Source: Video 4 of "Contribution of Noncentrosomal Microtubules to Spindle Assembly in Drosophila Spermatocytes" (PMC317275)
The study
The authors film live Drosophila primary spermatocytes by time-lapse confocal microscopy as they go through meiosis I, and ask where spindle microtubules come from in cells that contain centrosomes. They compare control cells, asp mutant cells and wild-type cells treated with colcemid, a drug that depolymerises microtubules.

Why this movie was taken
It is the colcemid condition, used to interfere with the movement of centrioles from the plasma membrane towards the nucleus without using a mutation. Wild-type adult males were fed colcemid for 8–12 h; under the microscope, a 1-s pulse of 350 nm light inactivated the drug so that microtubules could regrow. The single grey channel is GFP–α-tubulin (microtubules and free tubulin); chromosomes are not labelled with a separate colour. In this study, entry of GFP–α-tubulin into the nuclear region is used to mark nuclear envelope breakdown. One panel, with parts of neighbouring cells in view. No clock or scale bar is printed; most recordings used 15–30 s intervals, but the interval for this file is not stated.

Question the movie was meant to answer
After the drug is inactivated, where and when do microtubules appear in the cell, and how do they become arranged?

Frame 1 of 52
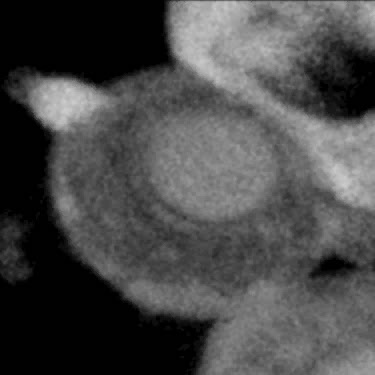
The cell at the centre is a Drosophila primary spermatocyte at the entry to meiosis I, and it holds plenty of tubulin but almost no visible polymer. Normally, its two centriole pairs leave the plasma membrane, where they dock during the long growth phase, and move to the nucleus on microtubule asters. The asters then separate, and once the envelope opens they help build a bipolar spindle around the bivalents. Colcemid blocks this by binding tubulin dimers and preventing their assembly, so the centrioles have probably been left near the cortex. Inactivating the drug with light asks whether microtubules then regrow only from those centrosomes, or also around chromosomes or nuclear envelope remnants.

GFP–α-tubulin is smooth and grainy here, with no asters, fibres or spindle, as expected for depolymerised dimers. It fills the round nuclear region more strongly than the surrounding cytoplasm, so by this study's criterion the envelope is already permeable. The region still has a clear outline, probably because membrane layers around it persist, and crowded membranes and mitochondria may exclude tubulin from the darker cytoplasm. The bright wedge at the cell margin has no radiating fibres and is probably part of an adjacent cell rather than an aster, though one frame cannot settle this.

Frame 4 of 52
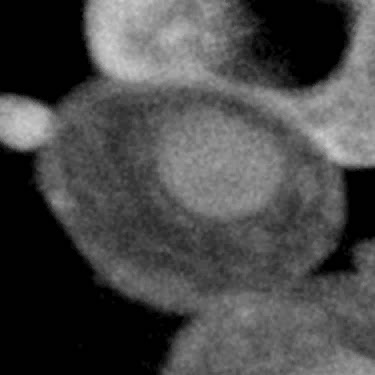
The spermatocyte still has no visible microtubule array. GFP–α-tubulin remains diffuse in the nuclear region and cytoplasm, with no fibres at the nuclear rim or inside it, so assembly is either still blocked by colcemid or too sparse to resolve. The nuclear region keeps its size and stays brighter than the cytoplasm around it. Tubulin therefore remains concentrated where the chromosomes lie without polymerising there, and the surrounding membranes are probably still holding that space together.

A small tubulin-rich spot persists at the cortex on the side away from the nucleus. It could mark a centriole pair left at the plasma membrane, but it has no aster and may just be a thicker patch of membrane-free cytoplasm.

The cell becomes more oval as its neighbours slide past and a gap opens beside it; with no spindle to push, shifting contacts probably reshape it. The bright wedge rounds up and shifts outward along the margin, supporting a separate cell or fragment rather than an aster.

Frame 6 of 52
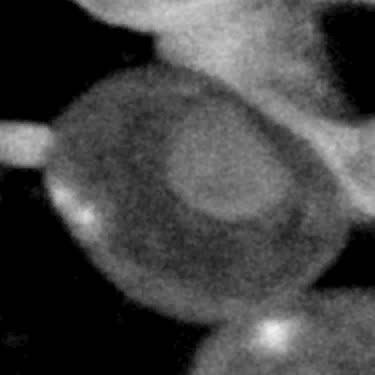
The spermatocyte has begun to regrow microtubules, starting at the plasma membrane. The faint cortical spot brightens sharply within one frame interval, then resolves into two close foci with signal spread along the membrane between them. A neighbouring cell lights up a compact focus at the same time, so the light pulse that inactivated colcemid probably fell just before this and released assembly-competent tubulin in both cells.

This supports the earlier guess that the spot marked stranded centrioles. The two foci are probably the cell's two centrosomes, still docked at the cortex far from the nucleus, where γ-tubulin in the pericentriolar material would nucleate microtubules as soon as dimers become available. The asters are still too short to show individual fibres.

The nuclear region shows no fibres inside or at its rim, although tubulin is abundant there. Centrosomes therefore respond first, while any assembly around chromosomes or envelope remnants is slower or not yet permitted. The slight dimming of the nuclear region may reflect tubulin uptake, bleaching or a focus change.

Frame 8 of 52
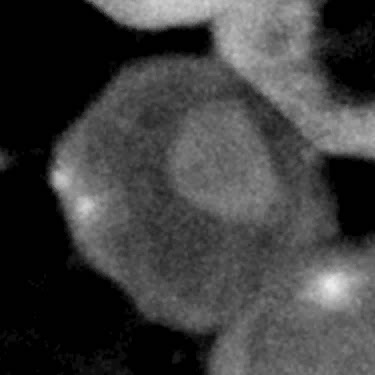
The spermatocyte's two cortical centrosomes keep nucleating microtubules but stay at the plasma membrane. They are now rounder, separate foci, and tubulin haze spreads from the inner one a short way into the cytoplasm, probably short aster microtubules too fine to resolve. Their spacing has hardly changed, and the brief smearing of signal along the membrane before they reappeared is probably a focus shift. The asters are not yet carrying the centrosomes toward the nucleus or clearly pushing them apart.

The neighbouring cell's focus has a broader halo, as expected for a larger aster, so regrowth is probably further along there.

The nuclear region still contains diffuse tubulin without fibres, but its outline has become less round, flattened on the side facing the adjacent cell. Cell contacts or a different optical section could explain this, since no microtubules are visible there to deform it. The bright wedge has now left the margin, confirming that it was not this cell's aster.

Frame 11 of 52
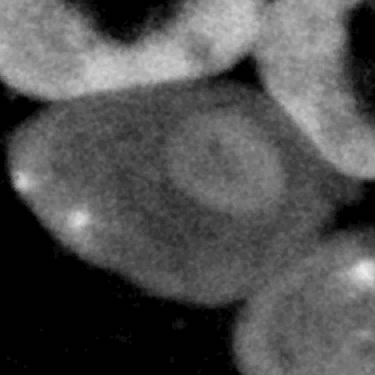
The spermatocyte's two centrosomes have moved apart along the cortex, to nearly twice their former spacing, but neither has left for the nucleus. They held their spacing at first, then separated in a single frame interval, just as a neighbour pressed against the cell and the whole cell lengthened. The foci spread proportionally more than the cell did, so passive stretching may not explain it all. Aster microtubules pushing or sliding along the cortex could contribute, but a sudden jump shared with the cell's shape could also reflect a skipped interval or a new focal plane.

Both centrosomes remain compact with short halos, so the asters have not grown much and no fibres bridge them or reach the nucleus.

The nuclear region has become oval and contrasts less with the cytoplasm, still without fibres. A darker patch inside it probably marks condensed chromosomes excluding tubulin, now in focus. Chromosomes and nuclear membranes have therefore not visibly started microtubule assembly, while the centrosomes remain the only active sites.

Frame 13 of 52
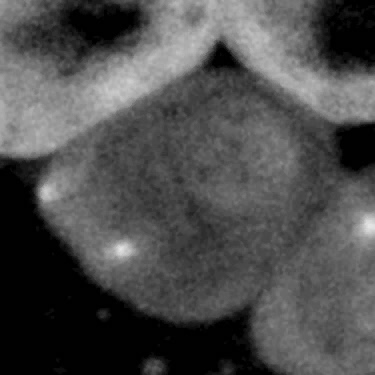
The spermatocyte's two centrosomes keep separating even though the cell has become shorter and rounder. Their spacing grows only slightly at first, then by about a third in the last interval. This weakens stretching of the whole cell as the cause and makes pushing or motor-driven sliding of aster microtubules more likely. The neighbours shift sharply in the same interval, though, so local deformation or a missed interval could still contribute.

The two centrosomes now differ in position: one remains at the membrane, with a short tubulin haze beside it, while the other sits slightly inside the cytoplasm, perhaps beginning to detach. Neither has approached the nucleus, and no fibres bridge them.

The nuclear region loses its even brightness and sharp edge, becoming mottled with darker patches. Tubulin may be mixing more freely with the cytoplasm as the surrounding membranes loosen, with chromosomes excluding it in places, but a new focal plane could look similar. No microtubules are visible there yet, so assembly remains centrosomal.

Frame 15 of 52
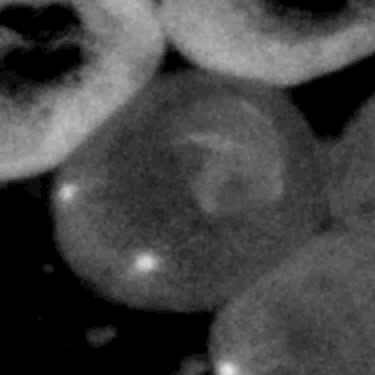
The spermatocyte has now begun to assemble microtubules in the nuclear region, far from either centrosome. Short tubulin-rich streaks appear within one frame interval: one follows the inner curve of the rim on the far side from the centrosomes, and a brighter one runs along an indented edge. Neither streak connects to an aster, and the asters remain compact with a wide fibre-free zone before the nucleus, so local nucleation is more likely than growth or capture from the centrosomes. This ends the purely centrosomal phase described earlier.

The position along the edge points to remnants of the nuclear envelope as the template. However, spermatocyte bivalents also lie close to the envelope, and the dark patch beside the fibres is probably a bivalent excluding tubulin, so chromosomes cannot be ruled out.

The centrosomes stay near the cortex, only slightly farther apart. The whole cell and its neighbours shift in the same interval, so a refocus or time gap could make the onset look more abrupt than it was.

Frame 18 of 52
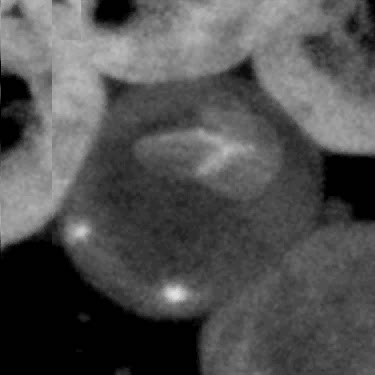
The spermatocyte is building its nuclear-region microtubules into thicker bundles without help from the centrosomes. The streak along the indented edge lengthens, then joins a second one that runs down into the region, and the two become a bright, branched array with no single focus like an aster. The gradual brightening over successive intervals supports real polymer growth, probably by local nucleation followed by bundling through motors or crosslinkers.

The bundles follow the fold between two lobes of the nuclear region, while the rim streak on the far side has faded or left focus. Envelope remnants pushed inward could template them, but bivalents beside the fold remain possible, since the chromosomes are unlabelled.

Both centrosomes remain compact near the cortex, only slightly farther apart, with no fibres reaching the array. The lower one now lies farther from the nucleus, which weakens the earlier idea that it was detaching. The whole field shifts in the last interval, so the lobed shape may partly reflect a new focal plane.

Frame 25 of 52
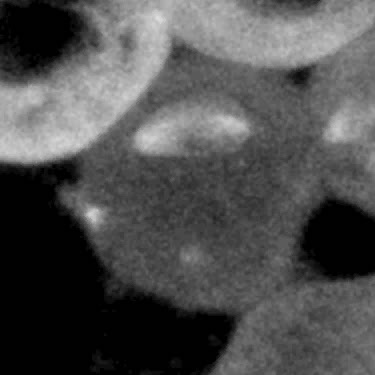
The spermatocyte is organising its nuclear-region microtubules into a spindle-like array with two ends, while both centrosomes stay away from it. The branched array first gives way to several long bundles that span the region and converge at one tapered end. That end brightens strongly while the array is at its longest; then the opposite end brightens and the whole array shortens by roughly a fifth and narrows into a compact lens. This order suggests that microtubules formed locally are being sorted and drawn together into poles, probably by crosslinkers and motors such as kinesin-5, Ncd and dynein, although a changed slice may add to the shortening. The dimmer middle probably holds bivalents that exclude tubulin.

The fold between the lobes disappears while the bundles persist, so it is not needed to maintain them, although envelope remnants could still have seeded them. A faint straight streak remains in the cytoplasm beneath the array, perhaps a few microtubules or a leftover of the retracted lobe.

Neither centrosome sits at a pole, and the streak reaches neither of them, which supports acentrosomal assembly. The whole field shifts at the end, so the inner centrosome's fading is probably loss of focus. A neighbouring cell also shows a bright tubulin-rich structure, but too little is in view to identify it.

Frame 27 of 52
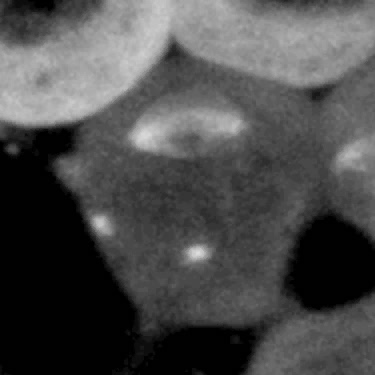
The spermatocyte keeps its two-ended spindle without centrosomes at the poles, and the array appears to be holding its shape rather than growing. Its length barely changes, and bundles now run as a nearly continuous arch from one tapered end to the other, with a thinner one along the opposite edge. They enclose a dark patch that is probably one or more bivalents excluding tubulin. Crosslinkers and motors probably hold the bundles together and keep the ends gathered. A dome of diffuse tubulin still lies outside the arch, so persisting membranes probably still bound this space.

The inner centrosome returns sharply in the last interval as the field shifts, supporting the earlier reading that it had only left focus. Both centrosomes are now compact and visible in the same view as the spindle, still far away, with unchanged spacing and no visible fibres reaching it.

The neighbouring cell's structure now shows bundles converging at one end, so it is probably part of a spindle too, though its centrosomes cannot be placed.

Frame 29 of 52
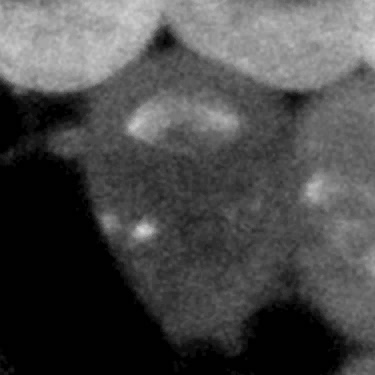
The spermatocyte keeps its spindle at nearly constant length while the view of its centrosomes changes abruptly. Their apparent spacing falls slightly, then drops to less than half in the last interval, as the inner one appears shifted sideways toward the one at the cortex rather than toward a spindle pole. The cortical centrosome dims in the same step and the cell outline narrows as a neighbour closes the gap beside it, so tilt or a new focal plane is the simplest explanation. Loose attachment to a deforming cytoplasm could add to it. The drop is therefore weak evidence about forces on the centrosomes, but the spindle shows no matching change, as expected if its poles do not depend on them.

The spindle now appears as a curved arch, brighter toward each end and dimmer in the middle, with its thinner lower bundle faded. Bivalents probably occupy the dark space beneath the arch. This may be a different slice through the same spindle; nothing here shows chromosome separation or spindle elongation.

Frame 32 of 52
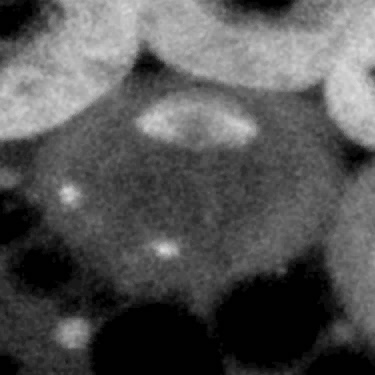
The spermatocyte keeps a compact bipolar spindle with its poles free of centrosomes, and the structure now looks more complete. Through most of the interval it is still an arch. In the last step it appears as a closed lens, with bundles along both sides, brighter toward each tapered end and surrounding a dimmer middle that probably holds bivalents. It is at most slightly longer, so this probably reflects a slice through its mid-plane more than new growth. Nothing shows chromosome separation.

The cortical centrosome fades from view, then both reappear as sharp foci about three times as far apart as before. The cell also becomes abruptly wider and the neighbours shift, so a refocus or time gap is likely, and the earlier close spacing was probably mostly tilt or focus. Both centrosomes stay near the cortex on the same side of the spindle. Just before the change of view, a faint straight streak crosses the cytoplasm on the far side of the inner centrosome. It may be a thin microtubule bundle, but it joins neither a centrosome nor a pole, so the centrosomes still appear not to be needed to maintain the poles.

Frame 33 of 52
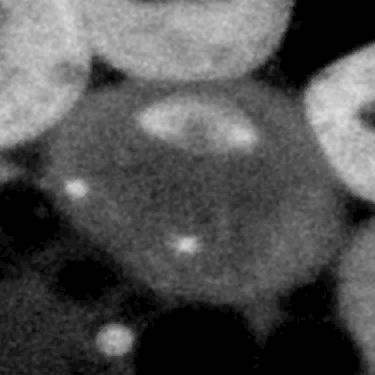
The spermatocyte holds its bipolar, centrosome-free spindle in what looks like a steady state. The distance between the poles is unchanged, and tubulin still concentrates toward both tapered ends around a dimmer middle that probably holds bivalents. Constant length with no widening central gap gives no sign of anaphase; the bivalents are probably still attaching and aligning, although they cannot be seen directly. One pole looks more compact and brighter while the side bundles blur, which could be continued pole focusing or a slightly different slice.

The spindle tilts by a few degrees as the neighbours shift and the cell changes shape, so it probably turns with the surrounding cytoplasm. The centrosomes end about a tenth farther apart, mostly because the inner one moves sideways, but neither approaches a pole. Their asters remain short, with no visible fibres reaching the spindle, so they still appear to be separate from it.

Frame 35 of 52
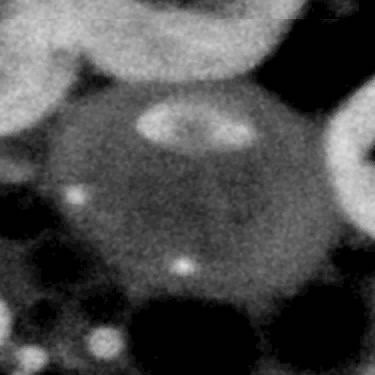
The spermatocyte keeps its bipolar spindle at constant length while the inner centrosome moves farther away from it. Tubulin is now divided more evenly between two broad half-spindles, with a dimmer zone between them that is still crossed by fainter signal along its edges. Bivalents gathered near the equator could exclude tubulin there, but they are unlabelled, and the steady pole-to-pole distance gives no sign of anaphase. The bright, compact pole seen before has spread and blurred, so the suggestion of continued pole focusing is weakened; a changed slice or flux of microtubules within the spindle fits as well.

The inner centrosome shifts toward the nearest cortex in both intervals, faster in the second, while the other stays at the membrane and their spacing barely increases. Aster microtubules pulled by cortical dynein could move it, though cytoplasmic flow or cell deformation is equally possible. The spindle does not follow and instead tilts slightly back, so the two structures still appear mechanically uncoupled.

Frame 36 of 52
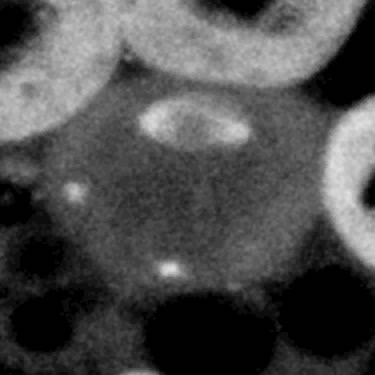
The spermatocyte holds its bipolar spindle at metaphase-like steady state, with no sign of anaphase: the poles are no farther apart, and may be about 5% closer, which is within what a changed slice could produce. Tubulin is again concentrated in two tapered ends, and a continuous bundle arches between them around a sharper dim centre, where bivalents probably exclude it. The broad, blurred half-spindles noted before were therefore probably a passing focal effect rather than microtubules redistributing between poles. Crosslinkers and minus-end motors probably keep the ends gathered, since no centrosome sits there.

The inner centrosome slides sideways along the nearby cortex, slightly toward its partner, while the other barely moves. This change of direction, as the neighbours shift around the cell, fits cytoplasmic or cortical deformation at least as well as the dynein pulling suggested earlier. The spindle does not follow it, and no fibres visibly link the two, so they still appear to be independent microtubule systems.

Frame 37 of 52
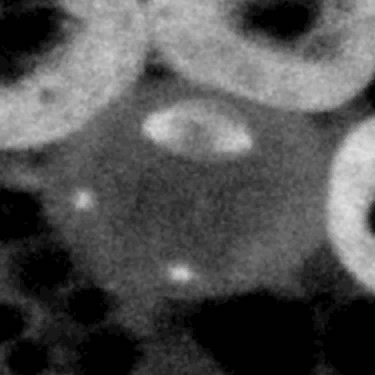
The spermatocyte holds its bipolar, centrosome-free spindle in the same metaphase-like state: pole-to-pole distance is essentially unchanged, and tubulin still concentrates in two tapered halves around a dimmer middle where unlabelled bivalents probably lie. The halves look broader and the central dim zone less sharp, but this look has come and gone before, so it is more likely a changed slice than microtubules moving between the poles. Nothing indicates anaphase.

Both centrosomes shift together in nearly the same direction and keep their spacing, while the spindle moves a little less and tilts by only a degree or two. At the same time the neighbours slide over the cell and close the gap beside it, so deformation or bulk movement of the cytoplasm is enough to explain the motion, and this interval adds no support for dynein pulling. The asters remain short, with no visible fibres reaching the spindle, whose poles are still being maintained without a centrosome at either end.

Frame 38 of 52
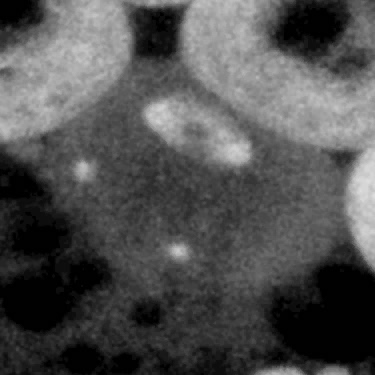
The spermatocyte's bipolar spindle turns as one rigid unit, by about 15 degrees, without changing its organisation. Tubulin still fills two tapered halves around a small dark central patch, where one or more unlabelled bivalents probably exclude it, so crosslinked bundles seem to hold the poles together through the turn. The spindle is narrower and about 5–7% longer, but a changed slice could account for this, and no widening midzone suggests anaphase.

The turn brings the spindle nearly parallel to the flank of the neighbour that slides down beside it, so pressure from that cell is the simplest cause. The centrosomes keep their spacing but come closer to the spindle, the one farther away by about a fifth of its distance to the nearer pole, and their axis turns only a few degrees. The spindle also becomes more parallel to that axis, so weak pulling by unresolved astral microtubules cannot be excluded. However, no fibres visibly link them, and both poles still lack centrosomes.

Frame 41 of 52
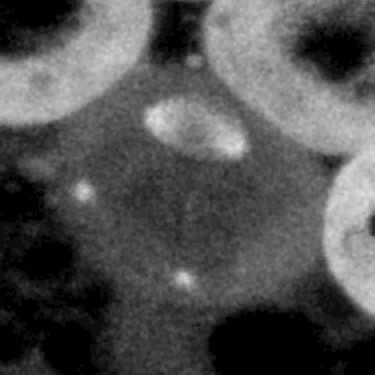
The spermatocyte holds its spindle in the same metaphase-like state, bipolar and without centrosomes at its poles. The spindle is about 7% shorter, cancelling the slight lengthening noted before, which was therefore probably a focal effect rather than the start of anaphase. Tubulin still concentrates at two tapered ends, now somewhat sharper, and the small dark central patch has filled in and become only a dim zone. The bivalent presumed there has probably moved slightly or left the slice; no chromosome separation can be inferred.

Both centrosomes move away from the spindle, mostly in the first step. The farther one gains nearly a quarter in distance from its nearer pole and keeps it; the other retreats by about a fifth, then comes partly back. The spindle turns back only a few degrees and does not follow. This reversal weakens the astral pulling suggested last time and again favours mechanical independence. Neighbours keep pressing on the cell, so deformation may cause the movement. A faint straight streak lies in the cytoplasm between the farther centrosome and the spindle, possibly a few astral microtubules, but it does not visibly join them, so the poles still lack an obvious link to either aster.

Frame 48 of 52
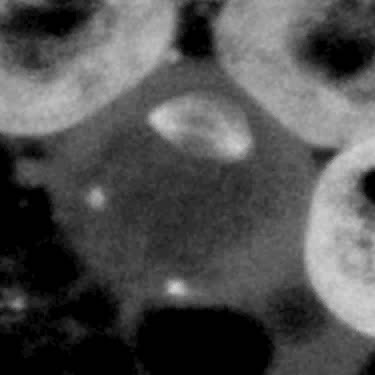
The spermatocyte keeps its bipolar, centrosome-free spindle at constant length, now with better focused poles. The broad ends seen earlier become tapered, one almost pointed, and separate bundles curve between them around dark slits where bivalents probably exclude tubulin. Continued gathering of minus ends by motors such as Ncd and dynein would produce this, although a better-centred slice and less noise in the last frames may sharpen the bundles too. The bundles run unbroken from end to end and no midzone widens, so there is still no sign of anaphase.

The centrosomes hold their spacing through most of the interval, then come about a tenth closer over the last two steps. One moves inward from the membrane and dims, partly leaving focus, while the other shifts to the cortex and extends a short streak along it, possibly aster microtubules. That one ends farther from its nearer pole, and the other gains almost nothing. Until just before this shift, the faint straight streak still lies between it and the spindle without visibly joining either, then it is lost from view. It could be a sparse astral bundle, but the spindle barely moves with the centrosome, so its poles still appear to be maintained independently.

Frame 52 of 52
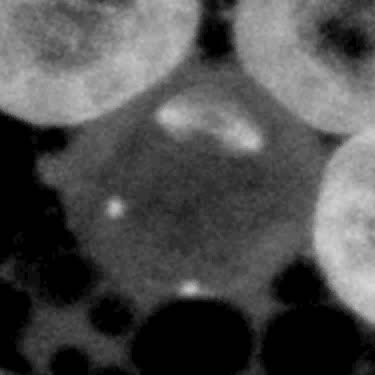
The spermatocyte ends the recording with a bipolar spindle whose poles still lack centrosomes, and with no sign of anaphase. Pole-to-pole distance is almost unchanged, but the lens has gradually become a curved arch, its lower edge concave and the pointed pole blunter. A similar arch came and went earlier, so a changed slice or slight bending is likely, and the earlier idea of continued pole focusing is weakened. The dim middle probably still holds bivalents.

The centrosomes come about 8% closer together, mostly in a single step, while tubulin-free spaces indent the cell edge and neighbours shift, so deformation could explain this. One lies flattened against the membrane. The other moves no nearer its pole.

Overall, microtubules regrew first at cortical centrosomes, then separately in the nuclear region, where they became bundled and bipolar. This supports a centrosome-independent route to spindle assembly, though envelope remnants and chromosomes remain unresolved as its seeds, and faint or out-of-plane astral fibres cannot be excluded.

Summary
Drosophila primary spermatocytes normally bring centrosomes to the nucleus on asters before building the meiosis I spindle. Colcemid left this cell without visible microtubules, although GFP–α-tubulin already filled the nuclear region (frames 1–4), so envelope permeabilisation probably preceded the recording. At frame 5, cortical signal, presumably from stranded centrosomes, began nucleating short asters, resolved as two foci at frame 6. They separated along the cortex by frames 11–13 but never reached the nucleus. The nuclear region became mottled and lost its sharp outline by frame 13, and at frame 15 streaks of microtubules appeared there. These thickened into branched bundles by frame 18, spanned the region as a long array at frame 22, then shortened by about a fifth into a compact two-ended spindle by frame 25. That spindle persisted through frame 52, shortening slightly (roughly a tenth) rather than elongating, with no anaphase and no centrosome at either pole. Crosslinkers and motors probably gathered its ends. The interval is unstated; at the study's usual 15–30 s, nuclear-region assembly lagged centrosomes by roughly 2.5–5 min, and the movie lasted about 13–26 min.

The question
The movie answers this partly. Where and in what order are fairly clear: microtubules regrew first at two cortical centrosomes (frame 5), then separately in the nuclear region (frame 15), with a fibre-free zone between. How they became arranged is also visible: streaks became bundles (frame 18), then a bipolar spindle with poles lacking centrosomes (frames 25–52; clearest at 36 and 48). This supports a centrosome-independent source. Exact timing is uncertain because the interval is unstated and the field shifts at frame 15. The nucleation site is unresolved: streaks followed the nuclear region's edge and fold, suggesting envelope remnants, but chromosomes are unlabelled, and other work on regrowth in these cells found nucleation at the membranes, in the nucleoplasm and at kinetochores (PMC4042853). Faint astral fibres remain possible: a dim straight streak lies in the cytoplasm between spindle and centrosomes (frames 23–24, 31 and 39–46), though it joins neither.

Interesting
1. Nuclear-region microtubules appeared ten frames after the centrosomes, and after the region lost its sharp outline (frames 11–15), although tubulin was there from the start. The study's undrugged asp cell also holds uniform nuclear tubulin for about ten frames before its first internal fibres, whereas in other work regrowth foci formed at kinetochores within seconds of the pulse (PMC4042853). The delay may therefore reflect meiotic stage or envelope rearrangement more than slow drug release. Confidence: low to moderate, because of focus shifts and unstated intervals. Test: image tubulin with membrane and γ-tubulin markers in z-stacks, inactivating colcemid at different stages.

2. The asters stayed small while the spindle grew and persisted, unlike the long asters in the study's control and asp cells. Residual drug, competition for tubulin, or better microtubule stabilisation near chromosomes could explain this. Confidence: moderate for the observation, low for the cause. Test: vary the light dose, track EB1 comets, and ablate one centrosome.

3. The spindle is about as long as the original nuclear region is wide, and a dome of diffuse tubulin lies outside its arch (frames 27–52). Persisting membranes might confine and bend it. Confidence: low, because a single slice could mislead. Test: label membranes and chromosomes, cut the membranes by laser, and measure spindle length and shape in three dimensions.

